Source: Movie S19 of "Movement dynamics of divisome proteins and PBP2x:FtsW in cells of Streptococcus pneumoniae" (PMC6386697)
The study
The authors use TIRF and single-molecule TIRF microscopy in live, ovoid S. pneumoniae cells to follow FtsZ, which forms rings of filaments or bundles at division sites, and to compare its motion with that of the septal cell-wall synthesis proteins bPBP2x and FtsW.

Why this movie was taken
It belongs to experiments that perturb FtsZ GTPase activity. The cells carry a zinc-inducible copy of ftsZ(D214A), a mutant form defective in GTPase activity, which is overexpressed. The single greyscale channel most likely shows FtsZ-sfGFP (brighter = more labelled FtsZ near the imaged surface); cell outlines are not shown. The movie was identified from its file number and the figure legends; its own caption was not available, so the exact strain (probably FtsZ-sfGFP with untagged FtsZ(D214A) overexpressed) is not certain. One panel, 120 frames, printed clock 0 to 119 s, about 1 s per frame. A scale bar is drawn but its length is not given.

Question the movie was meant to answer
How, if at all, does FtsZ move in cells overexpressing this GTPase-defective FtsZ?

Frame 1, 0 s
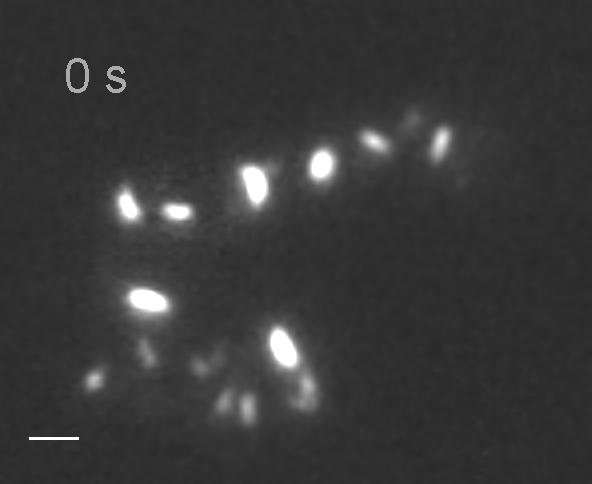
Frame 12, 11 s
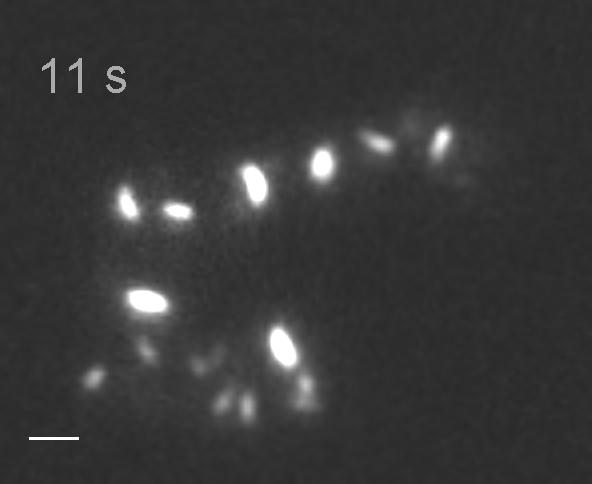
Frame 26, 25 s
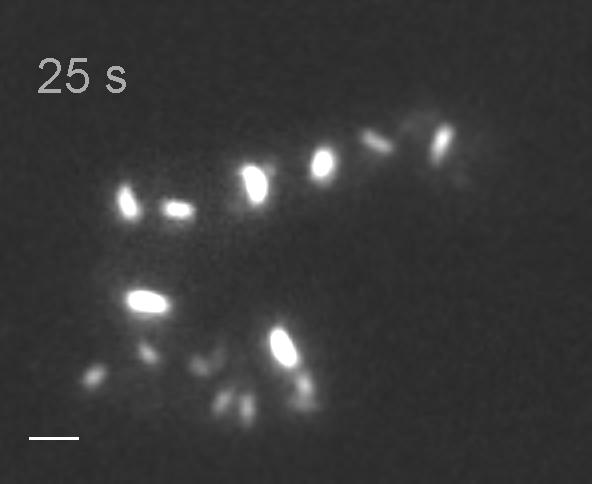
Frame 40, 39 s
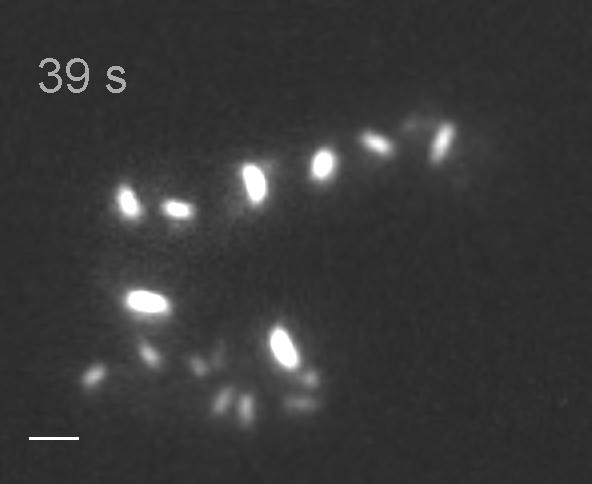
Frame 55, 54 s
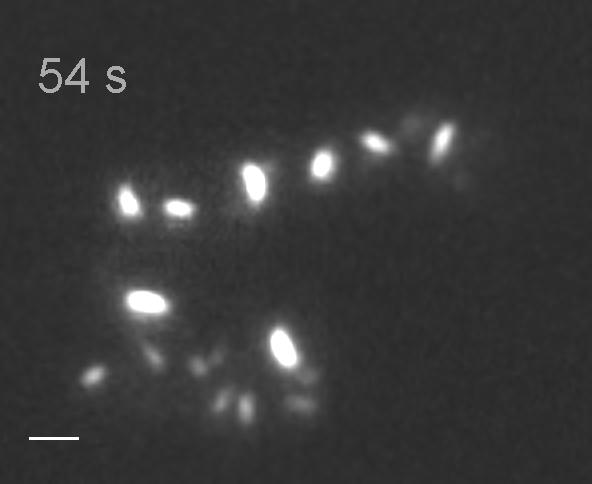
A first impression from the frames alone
One sparse FtsZ assembly reversibly stretches and condenses without leaving its site. Seen: the bar is fairly long and faint for the first several seconds, compact and brighter from roughly 10 to 45 s, long, thin and faint from about 51 to 75 s, and compact again by about 85 s. Its middle stays near one place. Established: treadmilling moves filament ends in one direction and does not predict a return to the earlier length. Inference: FtsZ filaments may slide apart and re-bundle, or exchange subunits at both ends, in a mode that survives impaired GTP hydrolysis and is normally masked by treadmilling. The main rival is a ring or cell tilting through the TIRF layer. The movie shows about one and a half cycles at one site, so periodicity is not established.

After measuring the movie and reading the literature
One faint FtsZ bar changes length and drifts
In one pneumococcus making a GTPase-defective division protein, one faint FtsZ bar looks long, short, long and short again within two minutes, but its centre shifts, its ends act at different times and its signal is not constant, so a pure stretch in place is not supported and ordinary slow turnover is the likeliest cause.

What cannot be tested comes first: the movie shows neither subunits nor the membrane, so no mechanism is established. Everything below concerns one bar, 1 of 7 measurable sites in one movie.

The first reader saw a faint FtsZ bar go long, compact, long and compact, and proposed filaments sliding apart and re-bundling in place. The length sequence is real. Two measurements agree: about 540 nm at the start, 400-450 nm from about 10 to 47 s, a peak of 650-690 nm at about 64-72 s, and 450-480 nm by 100 s. Frames are not repeated, and neighbours drift by about one pixel or less after 20 s.

A pure stretch about a fixed middle is not supported. The centre shifts by 110-130 nm and returns. The lower-right edge advances at about 10 nm/s while the upper-left edge still retracts; only then is signal regained at the upper left. Total signal falls by about 40% and later rises about 2.5-fold, so material is lost and gained in the imaged layer.

Whether there are two patches is not settled. Two diffraction-width spots fit clearly better at 72-96 s. But in a matched comparison over the lengthening itself, 40-75 s, two fixed spots and a fixed-centre stretch with free brightness tie (97.0 v 96.6%), and one moving, widening patch does better with one more parameter (98.6%). Fixed spots also fall short of the peak length.

Slow turnover and creeping is still the likeliest reading, about 60%. The paper gives this strain 3.4±5.4 nm/s, a tenth of wild type, with a tail (Fig. S25B), and shows wild-type spots that fade and reappear in one plane (Fig. 1). Fig. S23 adds no dynamics. Reversible length changes also occur at 2 of 8 and 2 of 6 usable sites in native movies and 3 of 7 with G107S, so they need no mode unmasked by the mutation. Against this, those events mostly travel: with the centre held within 200 nm only 1 of 10 native sites qualifies.

Local tilting is the main rival. The bar rotates by up to 25°, and the neighbouring band's position correlates with bar length, though it moves only about 12 nm. A mild focus change exists but follows the length peak. Sliding is not excluded.

The nearest opened paper, on B. subtilis, reports immobile, colliding and aggregating filaments in sparse rings; its equivalent mutant shows little variation in ring thickness. This is one ordinary-looking site; interest is low.

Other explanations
1. Local cell rocking or tilting through the TIRF layer (about 22%). For: angle, brightness and centre all change; no membrane label; the neighbouring band's x position correlates 0.69 with bar length, and the top group's y position 0.64. Against: those movements are only about 0.6-0.8 px (12-16 nm), and no other site's length follows bar length positively (-0.49 to 0.22). Not excluded.
2. Sliding apart and re-bundling, or two-ended exchange in one bundle (about 14%). For: length and peak brightness are anticorrelated (-0.63); a single patch of changing width fits 40-75 s well; changes with a near-fixed centre are rare in native movies (1 of 10). Against: centre shift, unequal end timing, signal not conserved.
3. Focus drift (about 4%). Several sites widen at about 70-100 s (bar 271 -> 320, top6 286 -> 331, c 283 -> 318 nm), so a mild focus change exists; it follows the length peak and is absent in the first long phase.
4. Bleaching or saturation: not the cause; the bar brightens, and touches >=250 in only 7% of frames.

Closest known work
Nearest opened: PMC8079713 (Whitley 2021, B. subtilis; passages). Same: sparse nascent rings hold moving and immobile (<10 nm/s, 35%) filaments of similar lifetime; filaments collide, aggregate and temporarily arrest; the equivalent FtsZ(D213A) slows treadmilling; cites slow subunit turnover in foci arrested by a PC190723 relative. Differs: it measures axial thickness, not length along the ring, and finds thickness variation SMALL in mutant rings, which goes against lively remodelling as typical of such mutants; different species.
PMC6386697 (source, opened): same strain and movie, slow residual motion; no length measurement.
PMC5979038, PMC6917738, PMC7320174, PMC7914567: search abstracts only, not opened; in-vitro FtsZ treadmilling, ordering, assembly and disassembly.
Left as new: only the description of one bar's length sequence in a D214A-expressing pneumococcus.

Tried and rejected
Pure stretch with conserved mass about a fixed centre (92.0% v 97.8% for two spots): rejected, but that test was not parameter-matched. The matched test is a near tie at 40-75 s, so a fixed-centre stretch with changing mass is not rejected by fit alone. Strictly fixed patches: do not reach the peak length. Drift: too small. Focus: wrong timing.
Failed or corrected steps: a check gave no output; a check picked up clock and scale-bar text and omitted the bar, redone with masks in a check. The bar is listed twice there, so S19 is 1 of 7, not 2 of 8. The raw counts in a check (sm01 3 of 10, sm21 3 of 7, sm05 14 of 21) include crowded or dim sites; the usable-site counts in a check replace them, with cut-offs chosen after seeing the data. Movie sm02 was not measured.

